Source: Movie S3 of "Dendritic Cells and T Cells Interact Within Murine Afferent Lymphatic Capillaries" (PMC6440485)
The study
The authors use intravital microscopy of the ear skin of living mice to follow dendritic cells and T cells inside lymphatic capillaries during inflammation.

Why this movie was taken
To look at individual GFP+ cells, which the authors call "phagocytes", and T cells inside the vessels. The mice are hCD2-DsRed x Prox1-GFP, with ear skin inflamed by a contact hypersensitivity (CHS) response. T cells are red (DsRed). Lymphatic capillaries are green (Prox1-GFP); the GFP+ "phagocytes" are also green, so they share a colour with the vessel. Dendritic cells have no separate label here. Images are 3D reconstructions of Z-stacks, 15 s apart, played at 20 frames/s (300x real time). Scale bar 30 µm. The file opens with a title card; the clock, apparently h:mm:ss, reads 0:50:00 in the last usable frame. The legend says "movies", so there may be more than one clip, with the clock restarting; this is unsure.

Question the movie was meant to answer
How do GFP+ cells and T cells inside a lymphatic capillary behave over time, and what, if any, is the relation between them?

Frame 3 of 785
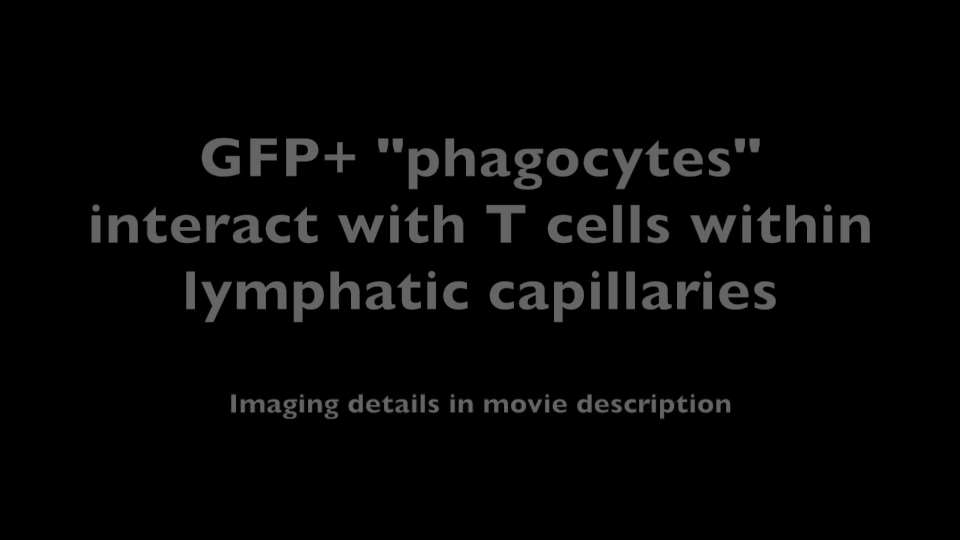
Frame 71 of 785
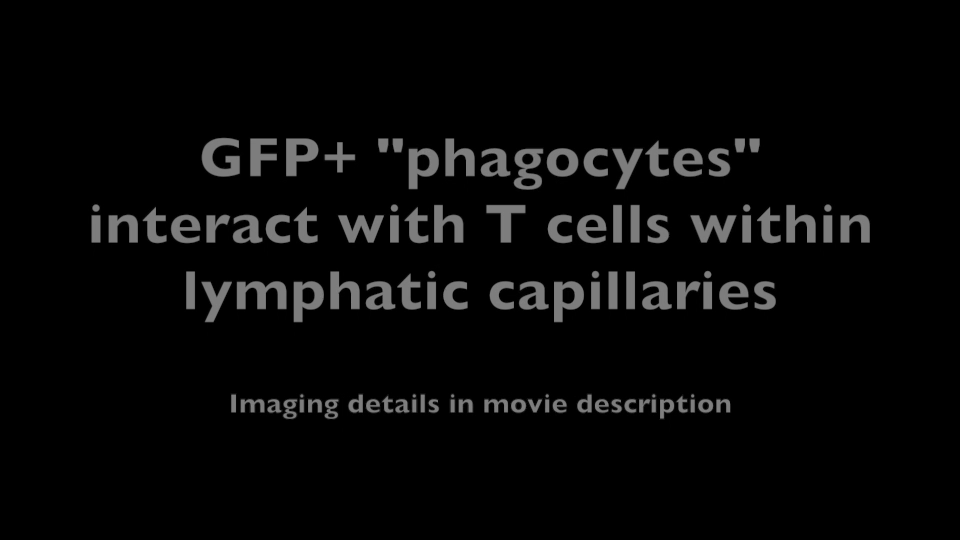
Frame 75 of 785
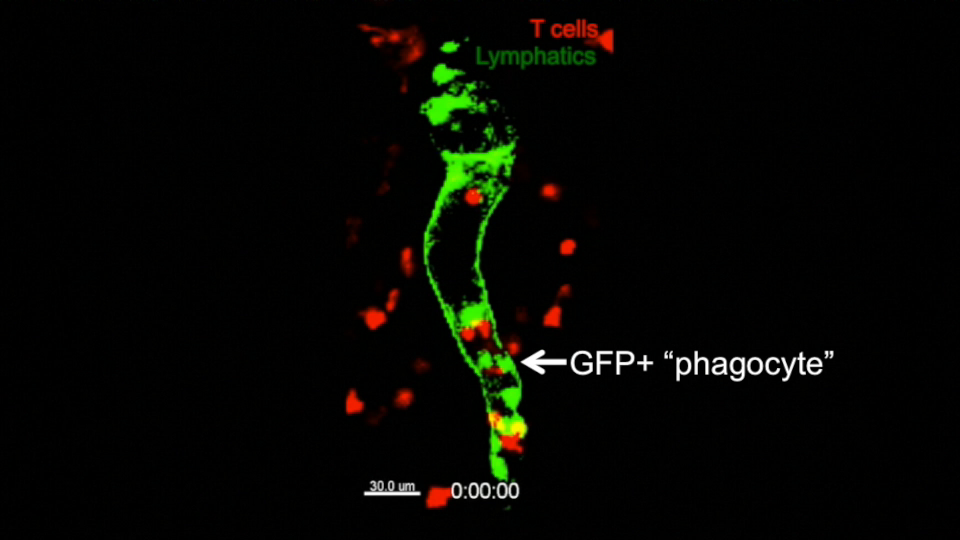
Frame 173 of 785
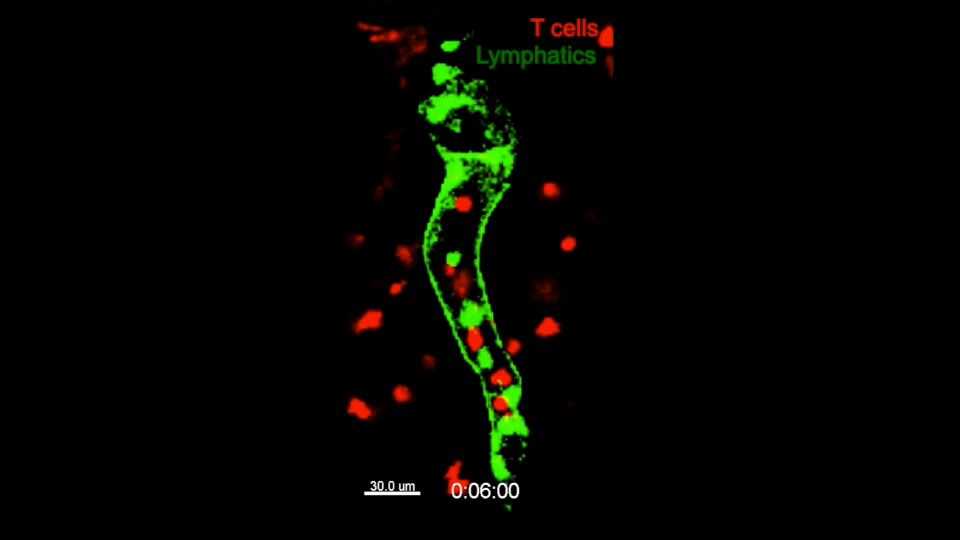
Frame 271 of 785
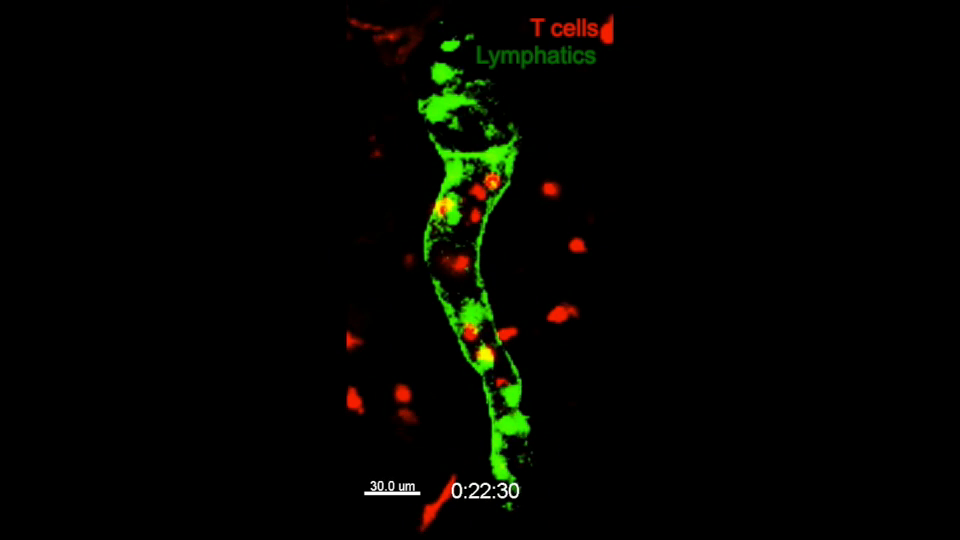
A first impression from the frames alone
The arrowed GFP+ cell makes a fast 60 µm run with T cells behind it, then stops at the wall. Notes track about 60 µm in five minutes (10-12 µm/min) and then little more than 1 µm/min. Frames show a compact GFP+ cell alone in the formerly empty lumen at 6:00 with T cells just behind, and at the wall with T cells by 7:30. In other work tissue macrophages usually move more slowly, so the pace suits a dendritic cell-like or recruited cell better, although identity is not shown. The T cells could follow it, push it, or share a cue or local flow. Since it overlaps the large body on the way, a piece emerging from that body is a weaker alternative.

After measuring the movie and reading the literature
Green cell runs, passes T cells, then pauses
In one recorded event inside an inflamed lymph capillary, a small green cell moved about 65 µm in seven minutes, drew level with and passed two T cells that had started ahead of it, then paused at the wall, which resembles the ordinary run-and-pause crawling already known for immune cells in these vessels.

What could not be tested comes first: there are no slices, flow tracer, identity markers or chance model, and this is one event. The first reader saw a GFP+ cell run quickly up a lymphatic capillary with T cells behind, then stop. The run and stop are real; the T-cell order is not as described.

The arrowed cell went from 101.5 to 35.6 µm along the vessel in 6.75 min, about 10 µm/min. Its axial position then hardly changed for three minutes before a slow creep. Drift was under one pixel in sampled frames, and a still GFP+ object scattered by under half a micron.

On the way it crossed a large fixed GFP+ body that could hide a swap. The excess-green path lines up on both sides, with about a minute unresolved. The body's green area rose while the cell was there and fell afterwards, but total lumen green fluctuated by about as much as one cell, so this only supports the track. A swap or fragment is unlikely, not excluded.

Three T cells began ahead. Two, at 16-21 µm, were reached and passed between 3:20 and 4:20; the third, further up, was not reached. One T cell was close behind from the start, and contact from behind is seen from 4:20. After the stop a T cell was ahead again. So T cells did not simply follow or push, although late following or pushing remains open. Other T cells in the lumen rose at up to 10 µm/min, crept or stood still. This, and reported capillary flow of 3-5 µm/s, argue against passive carriage, without proving crawling.

The behaviour looks ordinary. The one dendritic cell tracked in Video_1 covered up to 62 µm in seven minutes and at other times under 2 µm. The authors report that about three quarters of dendritic cells alternate patrol and arrest, and their speed plot reaches about 13 µm/min (by eye). Against repetition, the arrowed cell of the second clip only wandered in a sac, at most 29 µm in seven minutes.

Pace does not identify the cell: neutrophils also crawl in lymphatics, T cells here are as quick, and only about 11% of GFP+CD45+ cells fell in the authors' dendritic gate.

The source already shows this event: Figure S1B stars the same cell from start to wall, and the text calls such cells motile and interacting with T cells. Only the speed and the passing of two T cells are left as new, and independent crawling explains them as well as a convoy would.

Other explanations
1. T cells follow or push it. For: a T cell lies 5-11 µm behind from the start, with gap 2.7-8.0 µm to 2:00 and 1.1 µm at 2:20; contact from 4:20. Against: 2 of the 3 T cells ahead were reached and passed, so those were not followers then; a clear gap early on speaks against pushing before 2:20. Following or pushing after that is not excluded. About 0.15.
2. Lymph flow. For: several cells go up together, mostly early. Against: other T cells in the lumen crept or stood still; reported capillary flow of 3-5 µm/s is far faster than the cell. No tracer, so a weak pulse acting on a loosely attached cell stays possible. About 0.05.
3. Another cell or a fragment emerges from the large body. For: about 1 min unresolved, saturated green, noisy area balance. Against: the track lines up on both sides and the authors star one cell throughout. About 0.07.
4. Pace identifies a DC. Not supported: T cells here are as fast, and neutrophils average 4.3-5.8 µm/min in cremaster lymphatics. In Fig S1D only about 11% on average of GFP+CD45+ cells are CD11c+MHCII-high, with 5 of 6 mice under 10% and one near 40%. The cell is T-cell sized in projection. DC, monocyte and neutrophil stay open; a sessile macrophage is less likely.
5. Drift: rejected.

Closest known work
PMC6440485 (source; opened; nearest): same cell in Fig S1B. Left as new: only its speed and the order of T cells around it, n=1.
PMC8161367 (opened; review by the same group): DCs and T cells crawl and patrol in capillaries, about 1.2 µm/min net downstream for DCs; no GFP+ cells.
PMC5347029 (opened): neutrophils crawl inside lymphatics at 4.3-5.8 µm/min, mostly with flow; other tissue and cell.
PMC5821889 (abstract only): patrolling monocytes meet CD4 T cells in glomerular blood capillaries; other vessel.

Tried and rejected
Drift. Frame splice or repeat. Fragment budding: unlikely by track; area test noisy. Automatic GFP track after 7 min merges with the wall, so its step speeds (0-24 µm/min) are not used. Video_2 change map spoiled by overlays. First Video_1 tracker used the wrong frame spacing, redone in a check. A T-cell 'track' at 32-35 min moving down 9 µm/min looks like a linking jump; if real it would be counter-movement against a common upward drift.

